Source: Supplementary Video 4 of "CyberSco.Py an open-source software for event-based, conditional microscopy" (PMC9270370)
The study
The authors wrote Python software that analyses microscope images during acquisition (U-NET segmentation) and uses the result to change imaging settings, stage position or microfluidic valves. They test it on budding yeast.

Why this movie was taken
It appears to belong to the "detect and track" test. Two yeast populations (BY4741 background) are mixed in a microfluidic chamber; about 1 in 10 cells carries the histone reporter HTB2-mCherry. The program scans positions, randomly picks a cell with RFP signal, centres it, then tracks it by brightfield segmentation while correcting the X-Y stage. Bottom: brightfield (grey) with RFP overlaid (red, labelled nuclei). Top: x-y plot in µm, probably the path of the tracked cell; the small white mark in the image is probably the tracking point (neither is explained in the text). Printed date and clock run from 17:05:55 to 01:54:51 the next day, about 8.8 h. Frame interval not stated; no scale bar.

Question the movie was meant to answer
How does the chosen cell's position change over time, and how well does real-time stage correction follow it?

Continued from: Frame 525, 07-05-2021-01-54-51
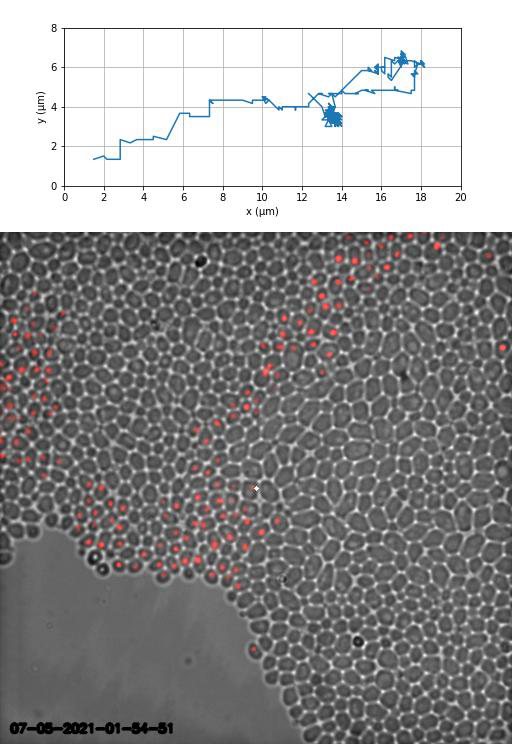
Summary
Budding yeast cannot crawl. They grow by budding, and in this chamber their growth moves their neighbours. HTB2-mCherry marks chromatin, so labelled nuclei report division and ancestry. At 17:05 cells were sparse. The tracked cell budded around 18:10 and divided its nucleus near 18:59, then again near 20:05, 21:17 and 22:27 and probably near 23:35, 00:46 and 01:50. She thus kept a 65–72 minute rhythm from open space into the packed sheet. Until about 21:56 her position barely changed. Just before 22:00 the whole tracked family shifted against the unlabelled colony within about three minutes, too fast for growth alone. By 22:14 colonies touched and inner cells packed into polygons. The family grew from two nuclei at 19:57 to about 16 at 00:27, roughly one doubling per 90 minutes. Relatives budding outside the marked cell probably pushed her inward until about 00:30. After that, growth of the confined sheet probably drove cells toward the remaining open space. The colonies filled the bay between them by 01:40, and the labelled rim sheared, opened and resealed by 01:51 while the sheet kept flowing outward.

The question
The movie answers this well. Stage correction worked: fixed debris shifted opposite to the plotted path by a matching distance (compare 19:56:59, 00:27:38, 01:12:15 and 01:54:51). The mark left the cell clearly only once, at 21:58 during the sudden shift, and was back on her a minute later. The first 1.5 µm of path is stage centring, because the cell kept its distance from debris. Her position then stayed within about 1 µm until about 21:56. By 00:27 she had moved about 5 µm inward, about half of it in the sudden shift, then she ran about 17 µm outward by 01:54, first at about 0.2 µm per minute and later in uneven steps. Neighbours can be followed across every large step, and her division rhythm is unbroken, so one cell very probably made the whole journey. Abrupt late steps may include small segmentation errors.

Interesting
Crowding did not visibly slow the tracked mother's cycle. In other confined yeast, growth-induced pressure inhibits growth and division [PMC11809470]. Here the sheet still had a free edge, so pressure near her may have stayed low. Confidence is moderate, from one cell and with later divisions partly hidden. Closing the chamber or measuring pressure while timing many mothers would test it.

The large mother redivided after about 70 minutes, but her first daughter needed about 105. The tracked mother took about 66 and her first daughter about 100. This fits the known longer G1 of daughters [PMC2756959]. Confidence is moderate, from two pairs. A Whi5 reporter across many pairs would time G1.

The central unlabelled family contains larger cells. They already look larger at 19:57, before crowding, and stay larger than inner cells of neighbouring colonies at 01:12. Inherited size, perhaps from diploidy, explains this better than compression alone. Confidence is low to moderate. DNA staining or flow cytometry of recovered clones would test it.

Labelled families can break up abruptly. One relative left the tracked family around 21:15 and lodged on another colony within about a minute, and the rim opened and resealed between 01:40 and 01:51. Confidence is high for the events and low for the cause. Tracking all cells while varying chamber height or flow, or arresting growth, would separate adhesion, flow and growth.

